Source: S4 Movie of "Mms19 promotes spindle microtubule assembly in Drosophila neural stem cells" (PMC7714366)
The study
The authors dissect brains from Drosophila larvae, compare wild type with animals lacking functional Mms19, and ask what the gene does in the mitosis of larval brain neuroblasts (neural stem cells), using live imaging, fixed staining and biochemistry.

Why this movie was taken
It is the wild-type example for measuring the movement of growing microtubule tips in neuroblast spindles. The brain expresses EB1::GFP (green, from a poly-ubiquitin promoter), a protein that binds and tracks growing microtubule plus ends, so moving spots mark growing tips. The dissected live brain was imaged with a 100x objective on a spinning disk confocal microscope. Single panel, one channel, 120 frames, one every 500 ms for 1 min (200 ms exposure); the printed clock runs from 00:00 to 00:59, apparently minutes and seconds. The green bar at lower right is 5 µm. The authors traced individual spots by hand, using only those with straight paths.

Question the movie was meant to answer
How do EB1::GFP-labelled microtubule tips move in the spindle of a wild-type neuroblast, and how fast?

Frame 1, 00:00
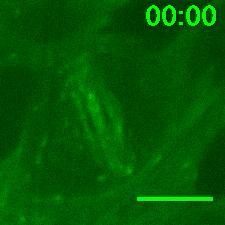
The neuroblast at the centre of this field is in mitosis and has already built a bipolar spindle, the microtubule machine that will pull its chromosomes apart. EB1::GFP binds the newly added cap at growing microtubule plus ends, with weaker signal along the lattice and in the cytosol. In other fly cells, microtubules arise at centrosomes, near chromatin and from existing spindle microtubules, and most plus ends point away from the nearer pole. Some end at kinetochores, some overlap with microtubules from the opposite half, and astral ones reach toward the cortex. Comet speed therefore reports polymerisation rate, the property to be compared with brains lacking Mms19.

Here several bundles converge toward two poles roughly 7–8 µm apart, bowing outward between them. One pole is marked by a compact bright focus, probably a centrosome dense with young plus ends; the other is more diffuse, perhaps because it lies slightly out of focus. The bundles are brightest along the spindle body, so many ends are probably growing there at once. The shape suits metaphase or a stage near it, but chromosomes are unlabelled. Surrounding cells also carry EB1 spots and fibres, as expected from a ubiquitous promoter. Direction and speed need later frames.

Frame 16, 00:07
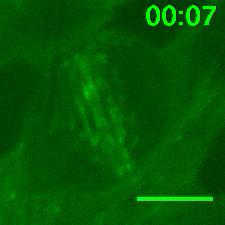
The neuroblast holds its spindle at steady state: microtubule ends redistribute within seconds while the poles stay 7–8 µm apart and the long axis barely turns. This fits metaphase, with no anaphase elongation. The clearest growing tip is astral. From 00:00 to about 00:06 a short EB1 streak leaves the narrower, compact pole and runs straight into the cytoplasm beside it, covering roughly 2 µm at 0.4 µm/s, as expected of a plus end polymerising outward from a centrosome.

Inside the spindle, smooth bundles break into streaks and spots. On the central bundle a bright patch builds in the half belonging to the diffuse pole. There one EB1 stream moving toward that pole meets another moving toward the equator, each at about 0.2 µm/s, so antiparallel tips probably pass one another rather than one site nucleating a burst.

Around the diffuse pole, short streaks splay sideways, probably young astral microtubules. At the compact pole the focus breaks into weaker spots and re-forms by 00:07, so the number of young ends near that centrosome probably fluctuates, though focus may contribute.

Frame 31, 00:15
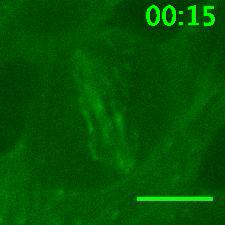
Growing plus ends run through each half-spindle in both directions, so the two halves contain overlapping antiparallel microtubules. On one outer path a compact EB1 spot travels from the narrower pole toward the equator, about 0.9 µm in 3.5 s at 00:11–00:15, or 0.26 µm/s, the outward polymerisation expected from that pole. On an inner path another streak runs the opposite way, from near the equator toward the same pole at about 0.24 µm/s until 00:13. Its microtubule probably began in the other half and grew past the equator, or began within the spindle with that orientation. Sliding of old lattice is too slow to explain it: poleward flux in other fly cells is about 0.015–0.05 µm/s (PMC5448806, PMC3080273).

In the diffuse pole's half, the crossed streams of the earlier patch separate, some EB1 moving on toward that pole and some toward the equator. A lateral fibre also extends past the equator and ends beside the narrower pole, so it may be interpolar.

The narrower pole has a strong compact focus, supporting a lasting centrosomal site. The diffuse pole dims and its side streaks fade, through fewer young ends or a focus shift. Pole separation stays at 7–8 µm.

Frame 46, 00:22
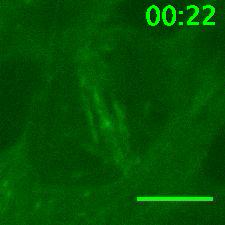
The narrower pole sends out a fan of astral microtubules while the spindle keeps its length, 7–8 µm. The clearest EB1 tip leaves that pole near 00:13 and runs straight past one side of the spindle for about 3 µm by 00:21, at 0.35 µm/s. On the opposite side, splayed streaks lengthen outward at about 0.3 µm/s, and a fainter tip grows along the cortex-facing side of the pole at a similar rate. These isolated tips report growth more cleanly than the crowded spindle body.

Within the spindle, EB1 sorts into three paths and its balance shifts toward the narrower pole's half. On one outer path the cluster that arrived at the equator dwells about 2 s, then spreads into a streak, part of it moving back toward the narrower pole; a second tip explains that better than one tip reversing. On the other outer path a spot creeps only a fraction of a micrometre in about 4 s. It may be a kinetochore-bound end growing slowly enough to match poleward flux, or a pause. At the end a bright spot gathers on the central path just beyond the equator, on the narrower pole's side, probably overlapping ends.

Both poles gain and lose their foci, so nucleation or focus fluctuates.

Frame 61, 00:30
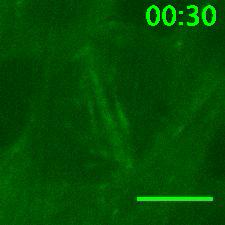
The spindle stays at metaphase-like steady state, poles still 7–8 µm apart, while EB1 gathered on the central path spreads toward both poles. The bright spot just beyond the equator draws out into a fibre running almost pole to pole. Within it some signal advances toward the narrower pole, and some runs about 1.4 µm toward the broader pole in 5–6 s, or 0.25 µm/s. Several tips growing in opposite directions along one bundle explain this better than one comet. One outer fibre fades, perhaps as its ends stall or leave focus. The other keeps a short EB1 streak near the equator for several seconds and brightens at the end; this could be slow kinetochore-bound growth or successive tips.

From 00:25 to 00:30 another astral tip leaves the narrower pole and runs straight outward, about 1.9 µm in 5.5 s, or 0.35 µm/s. Like earlier astral tips from this pole, it moves faster than most EB1 in the spindle. Just after it, a second side streak starts from the same pole.

Beside the spindle, probably in a neighbouring cell, an isolated spot advances steadily at about 0.2 µm/s through this interval, so growth there is slower than in the neuroblast's aster.

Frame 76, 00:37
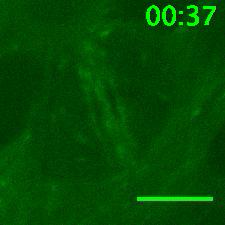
The spindle still turns over at steady length, with poles 7–8 µm apart, and its astral microtubules show clearly. From the narrower pole a thin fibre grows sideways at roughly 0.25–0.3 µm/s until EB1 marks it out to about 3 µm at 00:34; the part near the pole then dims, leaving a short distal streak that fades. This fits an astral tip outgrowing its older lattice, which binds less EB1, though the fibre may also leave focus. At the broader pole, a streak beyond the spindle brightens, perhaps another astral end or a tip in the adjoining cell.

On the outer fibre, the streak that had dwelt near the equator now runs toward the narrower pole. Its leading edge covers about 1.2 µm in 5 s, or 0.25 µm/s, then dims. A tip that leaves the equator at full growth speed and heads for a pole is not held at a kinetochore, so interpolar growth past the equator is the better reading. Other streaks in this half move the same way.

In a neighbouring cell, one EB1 spot follows a nearly straight path for about 1.6 µm in 7–7.5 s, or 0.22 µm/s.

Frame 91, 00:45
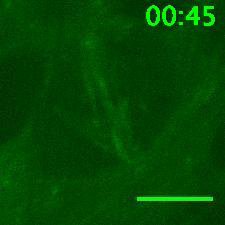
The spindle remains at steady state, with poles 7–8 µm apart and no anaphase onset, while EB1 shifts modestly from the broader pole's half-spindle toward the narrower pole. Early on, that broader half holds a diffuse mass of growing ends; by 00:44 it resolves into thinner fibres, and a streak about 1.5 µm long brightens next to the narrower pole. This could be a burst of young ends leaving that pole, tips arriving there from the equator, or a fibre entering focus; its direction is unclear.

An outer fibre from the narrower pole ends bluntly near the equator and holds there from about 00:41 to 00:45. It is a better candidate for kinetochore-bound growth than the earlier drifting streak, though unlabelled chromosomes leave this a guess.

Beyond the broader pole, the isolated tip runs steadily away from the spindle along the cell border, about 1.8 µm from 00:36 to 00:45, or 0.2 µm/s. It may be an astral end near the cortex or a tip in the adjoining cell; its speed matches the neighbouring cell's comet, which advances at about 0.2 µm/s until about 00:43 and then fades.

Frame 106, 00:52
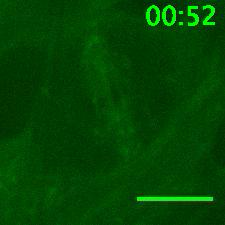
The spindle stays at metaphase-like steady state, its poles still 7–8 µm apart, while EB1 moves slightly back from the narrower pole toward the broader half. The long streak leading into the narrower pole persists to 00:46 and is largely gone by 00:47. From 00:49 to 00:51 only a compact spot remains there, probably young ends at a centrosome. No tip visibly travels away, so I cannot say whether the streak was a burst of growth or a fibre passing through focus.

The blunt outer fibre keeps its end until about 00:46, breaks into spots slightly nearer the narrower pole by 00:49–00:50, then fades. Shrinking ends lose EB1, so these spots are more likely new tips than a retreating one; this weakens my kinetochore reading.

The broader half ends as a diffuse mass, and a short EB1 streak appears just beyond its pole at 00:50–00:51, probably astral. No spindle comet stands clear enough to time here, but in a neighbouring cell one tip advances about 0.7 µm in 4 s, again near 0.2 µm/s.

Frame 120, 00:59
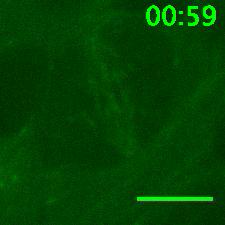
The spindle ends the minute still at metaphase-like steady state, its poles 7–8 µm apart and no anaphase begun, while growing ends again redistribute within it. The diffuse EB1 mass in the broader half thins from 00:53, and by 00:57–00:58 EB1 marks narrow fibres running across the equator. This fits tips extending along existing bundles, though fibres coming into focus could look similar. The narrower pole gathers a bright spot at 00:56–00:57 that is gone by 00:58, probably a brief cluster of young ends at its centrosome. At 00:59 a short streak lies beside that half-spindle, possibly an astral tip, but one sighting gives no direction.

In a neighbouring cell, an EB1 spot advances roughly 0.7 µm in 3 s, about 0.2–0.25 µm/s, matching earlier estimates. Over the whole minute, a steady spindle length thus coexists with tip turnover within seconds. Traceable spindle tips grew at about 0.2–0.3 µm/s in both directions along the bundles, while astral tips from the narrower pole grew at about 0.25–0.4 µm/s.

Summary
The neuroblast maintains a bipolar spindle by continuously replacing its microtubules. EB1::GFP marks growing plus ends; polymerisation along persistent fibres renews the array without lengthening it. From 00:00 to 00:59 the poles stay 7–8 µm apart, with no anaphase elongation, so a metaphase-like steady state is the best reading, though chromosomes are unlabelled. The spindle shifts about 1 µm, apparently together with neighbouring cells, which suggests tissue drift.

Within this stable outline, EB1 redistributes in seconds. Opposed streams cross in the broader pole's half near 00:08. The narrower half then gains share until about 00:25, and the central path's EB1 spreads toward both poles by 00:30. From 00:00 to about 00:37 the narrower pole repeatedly sends out straight astral tips. A streak lies beside the narrower pole at 00:45 and is largely gone by 00:47. By 00:59 all signal is dimmer, including in surrounding cells, so bleaching or focus, rather than spindle disassembly, probably explains most of the loss. Fibres moving through focus probably add to the changes.

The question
The movie answers in good part. Within the spindle, tips move along straight or gently bowed fibres in both directions in each half: some from a pole toward the equator, and at least as many from the equator toward the nearer pole. Traceable ones move at about 0.2–0.3 µm/s, for example 0.26 µm/s toward the equator at 00:11–00:15 and 0.25 µm/s toward the narrower pole at 00:32–00:37. Astral tips leaving the narrower pole are the cleanest, at about 0.25–0.4 µm/s (00:00–00:06, 00:13–00:21, 00:25–00:30, 00:30–00:35). The clearest neighbouring-cell tips move at about 0.2 µm/s. Overlap leaves the spindle values as a range, not a reliable mean. This wild-type movie alone cannot show what Mms19 does.

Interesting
1. Many tips travel toward the nearer pole at about 0.2 µm/s, much faster than the poleward flux of 0.015–0.05 µm/s measured in other fly cells (PMC5448806, PMC3080273). They may belong to microtubules from the opposite half growing past the equator, or to microtubules started within the spindle. Confidence is high that such tips exist, and moderate that they are as common as outward ones. In the companion Mms19-mutant spindle, motion was mainly toward the equator, but that is one spindle each. Many spindles, plus photoactivated tubulin and an antiparallel-overlap marker, would test it.

2. Astral tips seem to grow faster than spindle tips. Crosslinking or crowding in bundles could slow growth, or overlapping comets and tilt could lower the apparent spindle speed. Confidence is moderate for the difference, low for its cause. Three-dimensional tracking in sparsely labelled spindles would separate these.

3. EB1 lingers near the equator on an outer fibre (about 00:22–00:29) before running poleward, and another fibre ends bluntly there (00:41–00:46). The second could be slow kinetochore-bound growth, or successive tips in an overlap zone. Confidence is low. A kinetochore label would test it.

4. One pole looks broader and the other narrower, and EB1 brightness fluctuates at both. This could reflect the unequal centrosomes known in fly neuroblasts (PMC7433902), with bursts of nucleation, or merely tilt and focus. Confidence is low. A centrosome marker, an apical polarity marker and fast z-stacks would test it.

